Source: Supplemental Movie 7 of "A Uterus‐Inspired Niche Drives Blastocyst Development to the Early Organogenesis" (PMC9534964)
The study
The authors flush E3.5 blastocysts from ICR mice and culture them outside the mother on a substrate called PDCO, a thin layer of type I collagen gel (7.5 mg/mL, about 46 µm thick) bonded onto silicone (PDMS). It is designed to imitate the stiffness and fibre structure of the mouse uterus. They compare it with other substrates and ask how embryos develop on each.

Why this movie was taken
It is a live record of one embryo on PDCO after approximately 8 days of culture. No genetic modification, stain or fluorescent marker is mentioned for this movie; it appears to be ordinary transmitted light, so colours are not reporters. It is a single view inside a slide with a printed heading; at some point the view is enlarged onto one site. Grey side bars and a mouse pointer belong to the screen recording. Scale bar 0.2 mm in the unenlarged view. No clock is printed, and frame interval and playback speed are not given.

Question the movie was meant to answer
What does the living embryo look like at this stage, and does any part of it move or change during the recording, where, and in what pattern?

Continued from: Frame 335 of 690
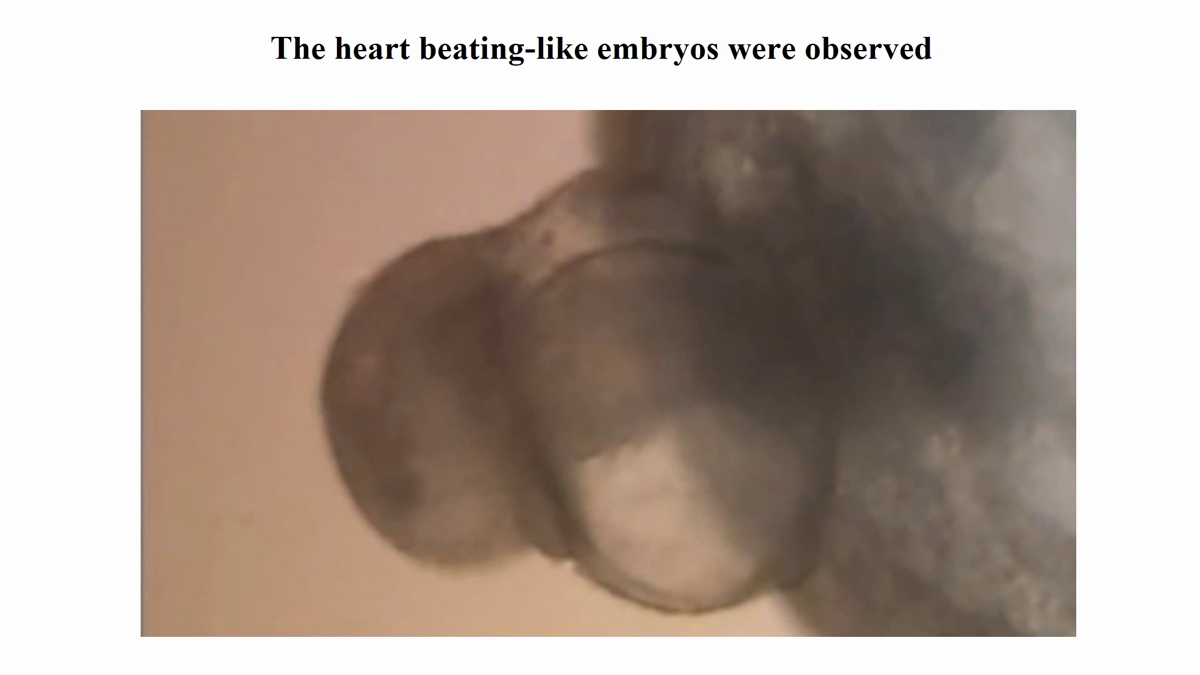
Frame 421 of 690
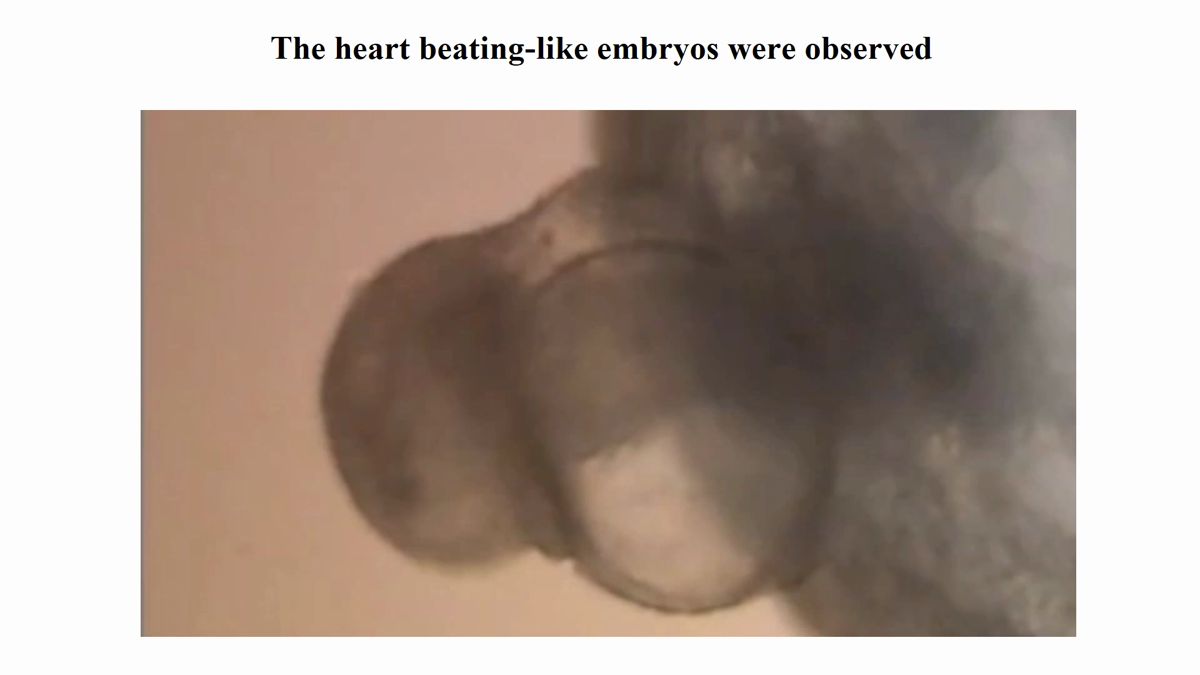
The embryo beats four more times, beginning near frames 341, 362, 383 and 405, so the rhythm is sustained and even, with 20 to 24 frames between beats. The amplitude does not fade: the clear vesicle's cap border rises by about 13 to 15 µm each time and returns to the same resting place.

The parts of the site keep their order. The lobe's outer rim and the cap's top rim reach full displacement within about two frames of onset. The cap's lower border and the wall shared with the lobe go on moving until four to six frames after onset. A contraction that spreads along the wall from the top would do this, but so would simultaneous contraction with slow yielding of fluid and thin wall.

The dense mass and nearby main wall are tugged by only about 1 µm in step with each beat, as tissue anchoring the contractile wall would be. This makes it unlikely that the dense mass is the main motor, though cells deep within it could contribute unseen.

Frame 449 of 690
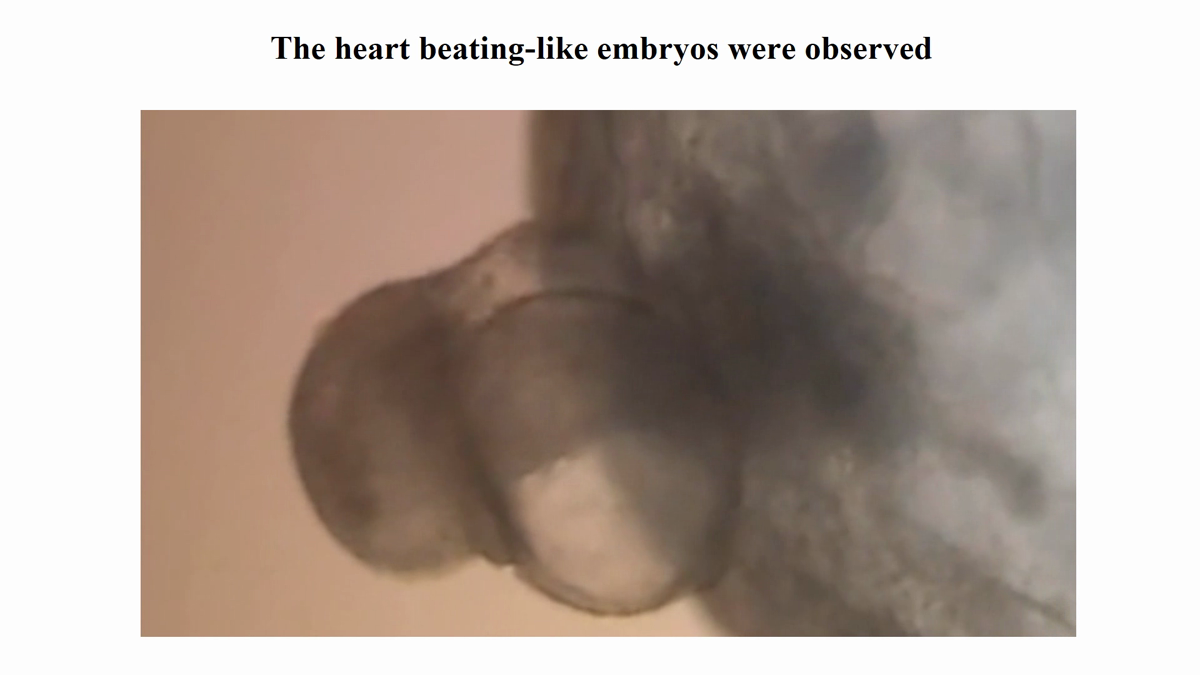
The small vesicles beat once near frame 428 and begin another contraction near frame 448, keeping the earlier interval. In between, the clear vesicle's cap relaxes fully. From about frame 439 the lobe, clear vesicle, speckled wall and dense mass also shrink together to about 0.88 of their former size, which is the view zooming out. The two kinds of change are distinct: the zoom scales all tissue alike, whereas the beat moves the cap and the wall shared with the lobe against the main wall.

The wider view brings back the far margin of the dense mass, which is ragged and grades into the main wall, with a dark strand nearby. The mass therefore probably belongs to a thickened, multilayered part of the main wall and may serve the beating outgrowth as a base. The strand could be a cell cord, an early vessel or a fold, and it does not move with the beat.

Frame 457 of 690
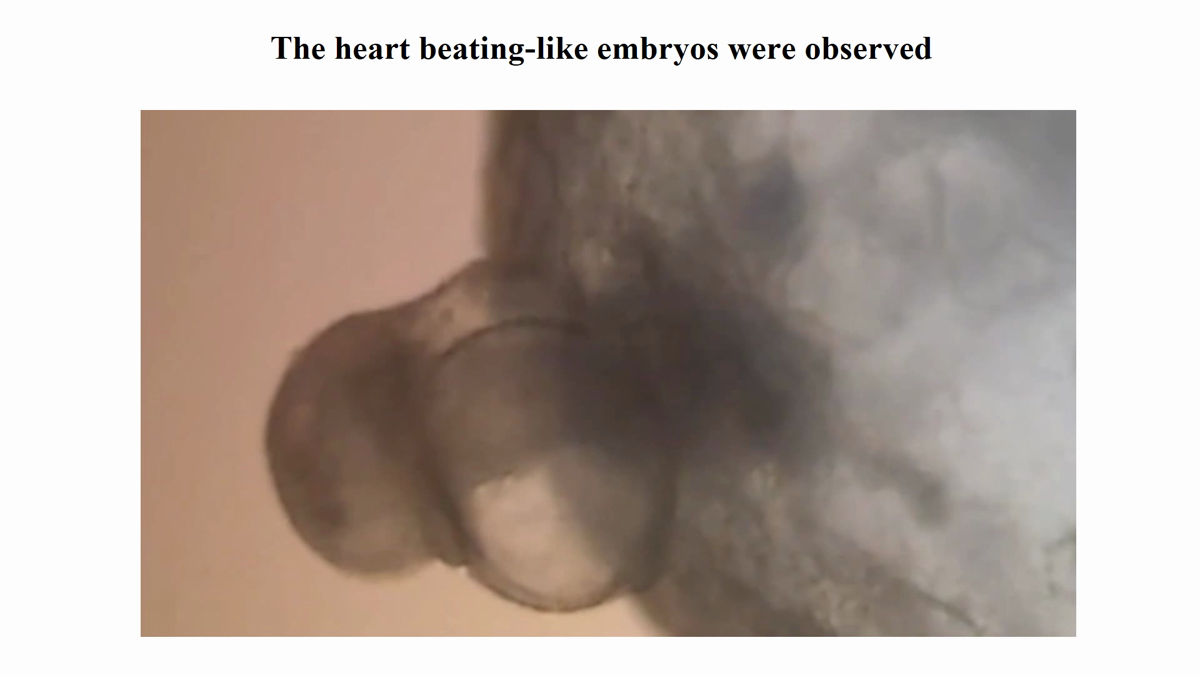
The small vesicles complete one shortening in this short interval. The clear vesicle's cap rises by about 8 µm from frame 449 to 455 and has started to relax by frame 457, on top of the shared shrinkage to about 0.9 as the view zooms out. The outer lobe recovers sooner than the cap, as in earlier beats. The dense mass, the dark strand and the rounded light-absorbing cluster only scale with the view.

With more of the main wall back in view, the dense mass has a rounded far margin, and beyond it lie pale compartments outlined by thin darker lines. These could be spaces of an early vascular plexus, as in a normal yolk sac, with the rounded cluster as a blood island. Folds in a fluid-filled wall would look similar. Nothing is seen moving through them during the beat, so the contraction is not visibly pushing fluid or cells into this wall.

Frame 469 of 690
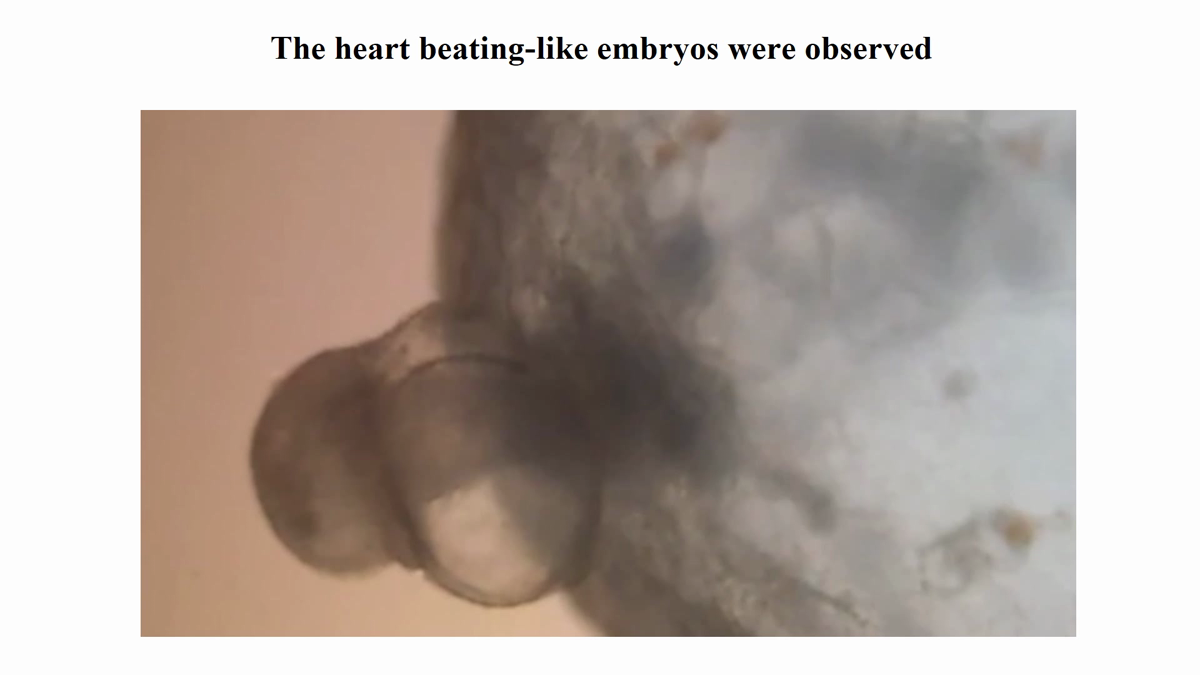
The small vesicles relax and then pause between beats: the clear vesicle's cap finishes lengthening by about frame 461 and stays at rest to the end of the interval. The outgrowths, the dense mass, the rounded cluster and the dark strand meanwhile shrink together to about 0.85 of their former size as the view zooms out. The pause, taking up a large part of each cycle, gives the contractile cells time to recover and the wall time to return to the same resting shape.

Tinted clusters in the main wall come back into view, one beside a crumpled, loop-like outline. In a normal yolk sac, blood-forming cells lie against endothelial channels, so this could be a blood island next to an early vessel, though a fold holding pigment or debris would look similar. The rounded cluster near the dense mass lacks that tint and is blurred. My earlier suggestion that it is a blood island is therefore weaker: it may simply be thicker tissue at another depth. No cells are seen moving along the loop, so there is no evidence of circulation.

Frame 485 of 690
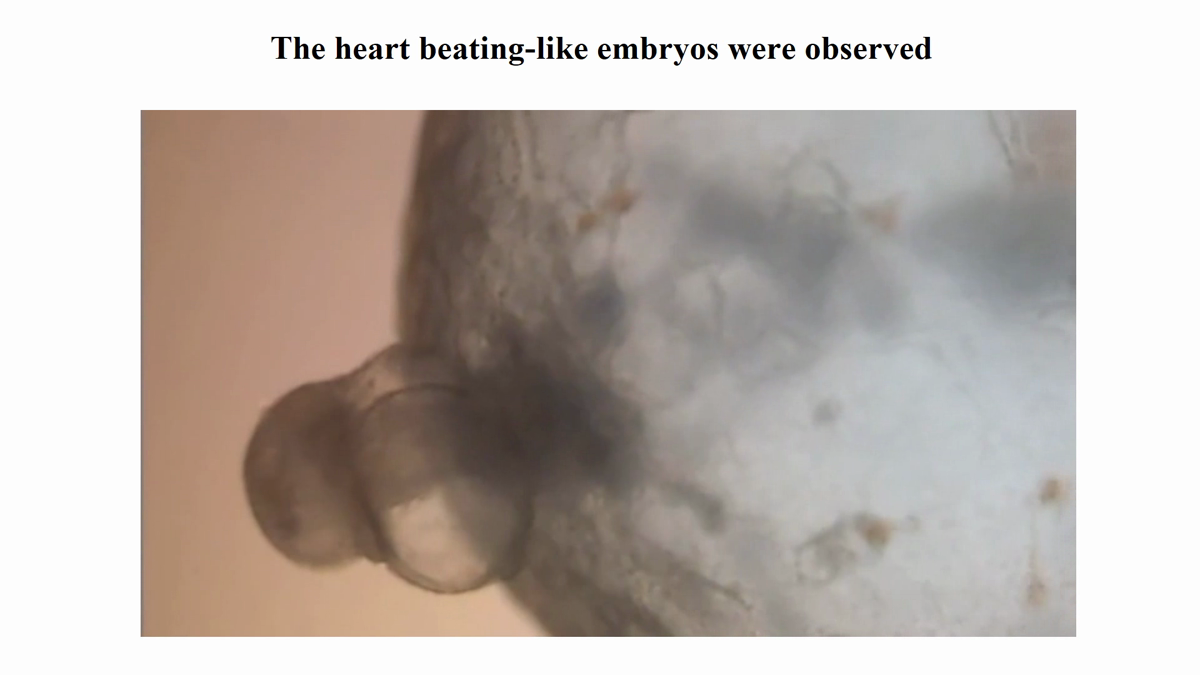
The small vesicles contract once more, beginning near frame 471. The clear vesicle's cap shortens by about 12 µm within four frames and relaxes over the next eight or so, while all tissue shrinks to about 0.82 of its former size as the view zooms out. The dense mass keeps its outline and the dark strand beside it neither bends nor shortens, so the movement stays confined to the outgrowths.

More of the tinted clusters are back in view. Some have drawn-out corners, and two near the loop-like outline are joined by a fine thread. Such shapes suggest cells or cell remnants anchored at several points to the wall or to thin cords, rather than blood cells floating in fluid. Blood-forming cells held among early endothelium could look like this, but so could pigment-laden or dying cells caught on strands. The tint is compatible with haemoglobin but cannot identify it. None of the clusters moves along an outlined channel as the outgrowth beats, so circulation remains unsupported.

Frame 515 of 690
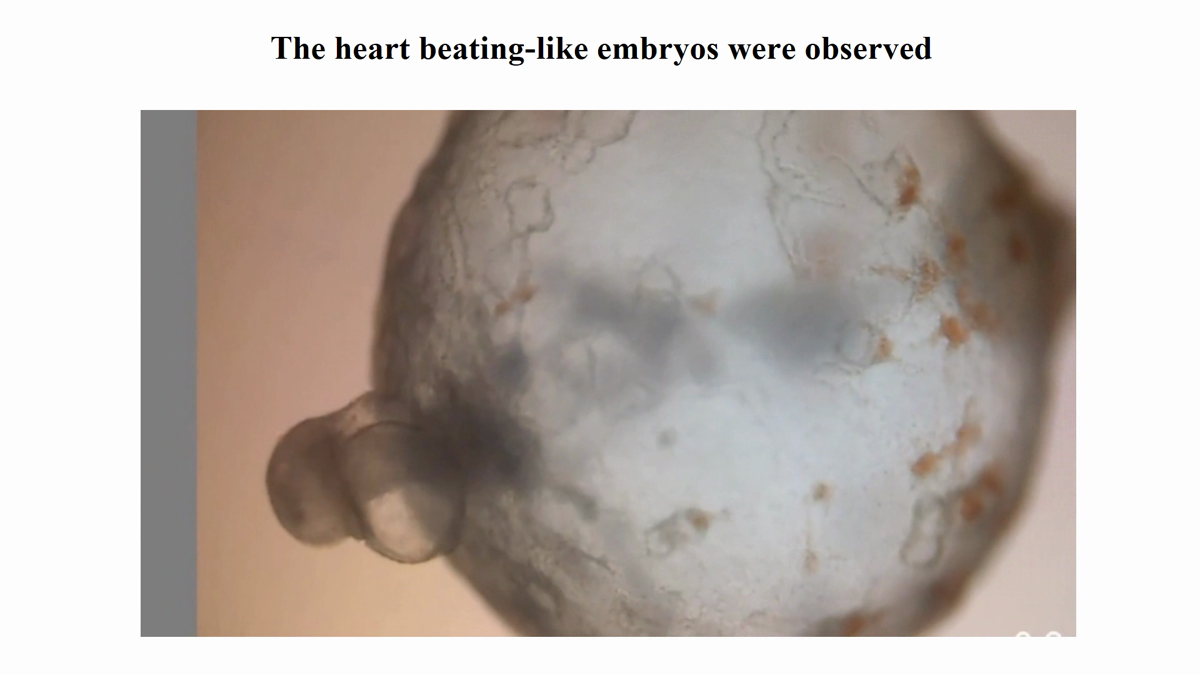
The small vesicles beat twice, beginning near frames 491 and 513, so the rhythm continues while the view zooms out and all tissue shrinks to about 0.69 of its former size. Each time the clear vesicle's cap shortens by about 10 µm against a main wall that does not move with it.

With the far wall back in view, the tinted clusters prove regional: they crowd toward the side with the thick bulge and are sparse near the beating outgrowths. Seeing the curved wall edge-on would crowd them at any margin, yet the opposite margin has few, so the asymmetry is probably real. In a normal yolk sac, blood islands also arise in a restricted zone of extraembryonic mesoderm, so local blood formation is plausible, though local cell death or pigment build-up could look similar. If so, blood-forming and contractile tissue would lie on opposite sides of the vesicle.

Several closed loops have clear interiors, with tinted clusters beside rather than visibly inside them. If they are vessels, they are not visibly blood-filled; folds or small cysts remain as likely. Nothing moves along them.

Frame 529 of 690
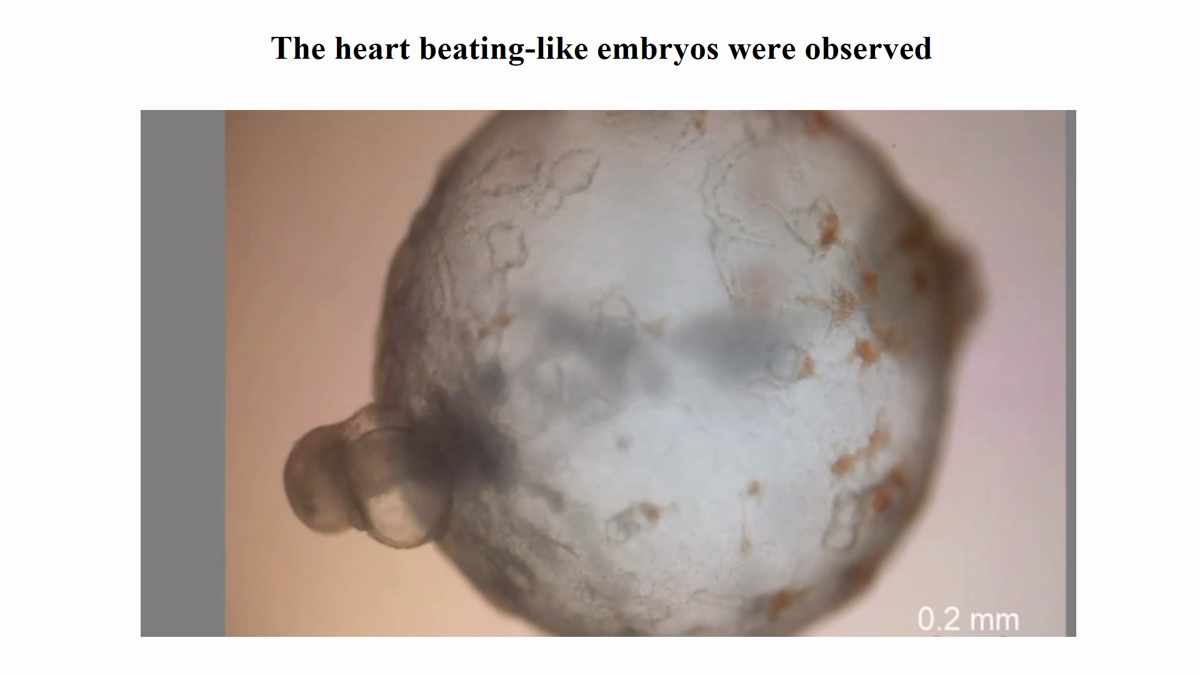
The small vesicles pass the peak of one contraction and relax: the clear vesicle's cap is fully shortened around frame 517 and back near rest by about frame 523, while all tissue draws together to about 0.86 as the view zooms out. The thick bulge is fully back in view and takes no visible part in the beat; it keeps its peaked outline and does not pull on the wall beside it. The contractile tissue is thus confined, as far as can be seen, to the opposite side.

Tinted clusters lie within the bulge and around its base, and one nearby has a branched shape with fine processes spreading over the wall. In normal mouse embryos, blood islands form in the proximal yolk sac, toward the ectoplacental cone, the trophoblast at the attachment pole. The bulge could therefore mark an equivalent pole, with blood-forming tissue around it. That is a guess: stressed or dying tissue could also thicken and collect pigment there. The branched shape fits cells anchored along cords, but does not show a perfused vessel.

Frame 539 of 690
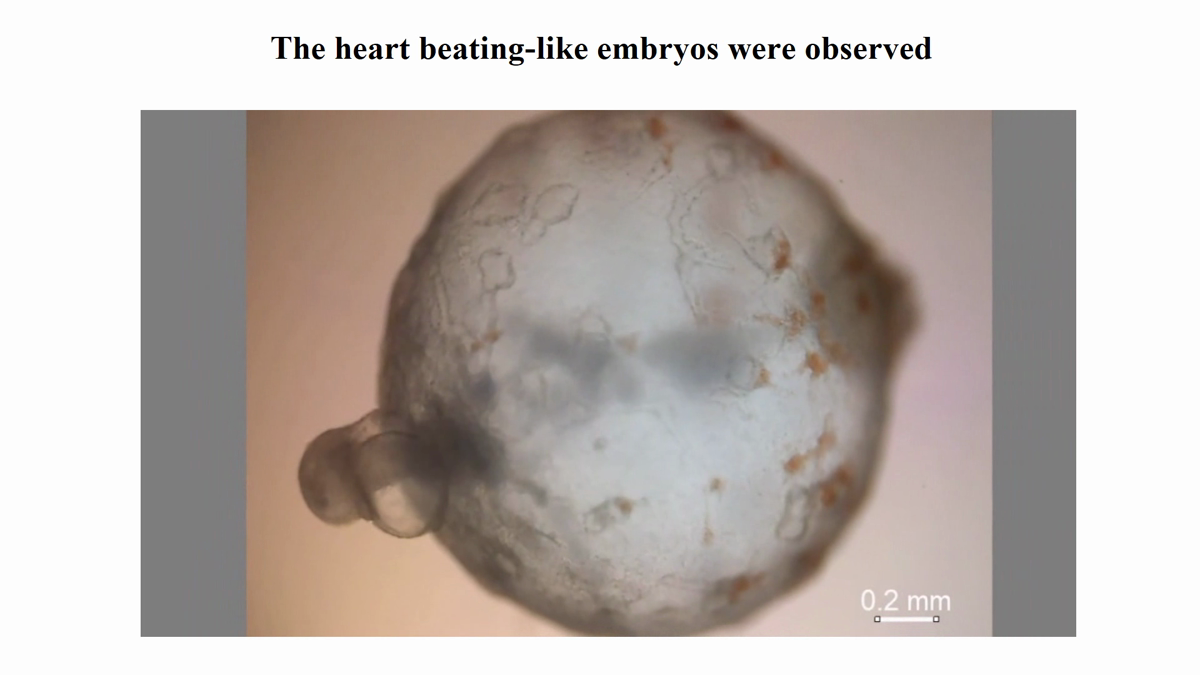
The small vesicles contract again, beginning near frame 534 and still shortened at frame 539, with the clear vesicle's cap displaced by about 12 µm from rest. All tissue also draws together to about 0.89 as the view zooms out, and the thick bulge keeps its peak without tugging on neighbouring clusters. With the scale bar back, the main vesicle again measures about 1.7 mm across, as at the start. The beats have therefore caused no measurable net swelling or fluid loss: each one squeezes a small outgrowth and is fully reversed.

More of the wall is visible, and the tinted clusters extend in a broad arc along the margin to both sides of the bulge, rather than forming one tight focus there. In normal mouse yolk sacs, blood islands form a belt around the proximal region, and this arc could be part of such a belt seen from the side. Without a blood marker, scattered pigment or dying cells remain possible, and no cluster moves as circulating cells would.

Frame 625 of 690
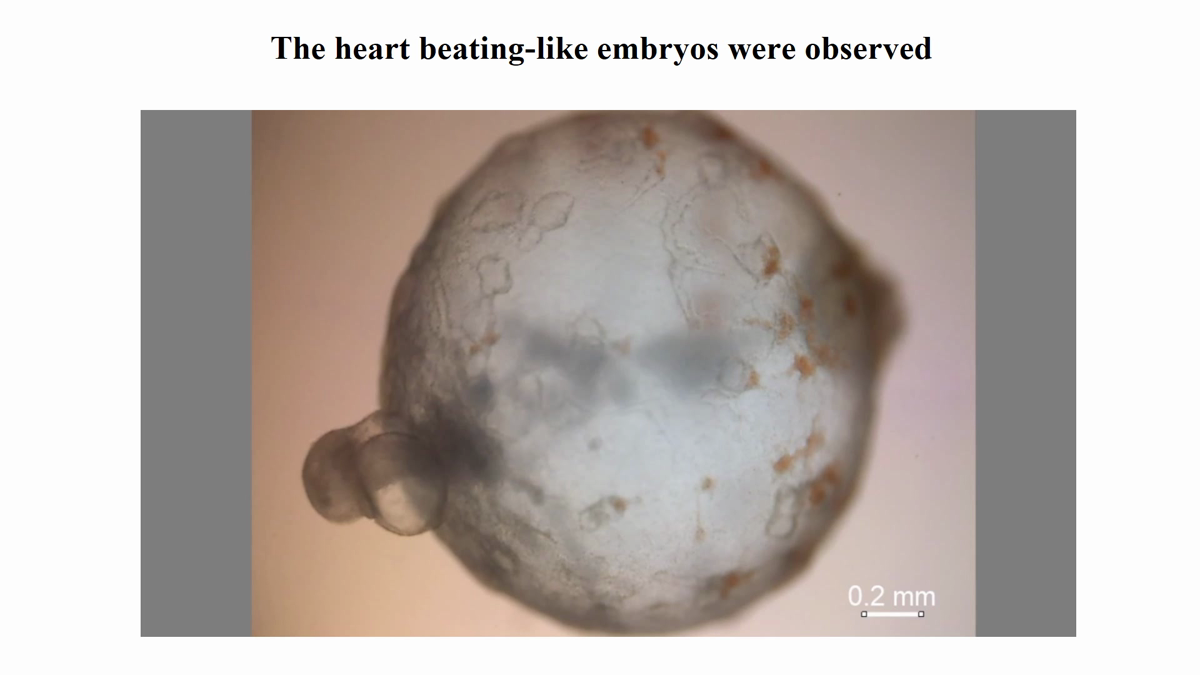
The embryo beats four times in this interval, beginning near frames 557, 578, 600 and 621, and the view, steady again after a last shared shrinkage of about 3 percent, shows the whole vesicle at once. Only the small vesicles move strongly. Their walls swing by several micrometres, while the inner masses, wall loops and tinted clusters shift by less than 1 µm in step with them, and the bulge hardly at all. The small shift elsewhere is probably passive: the beating wall tugs on a fluid-filled sac to which it is attached.

Near the margin below the bulge, a pinched, two-lobed outline lies against several tinted clusters. Its waist neither narrows nor opens, and the clusters do not move along it. If it is an early vessel, it carries no visible flow; a fold or small cyst would look the same.

The blurred inner masses could include embryonic tissue, but they show no separate beat. The contractile tissue thus lies in a side outgrowth, with no recognizable body axis around it, so calling it a heart would go beyond the evidence.

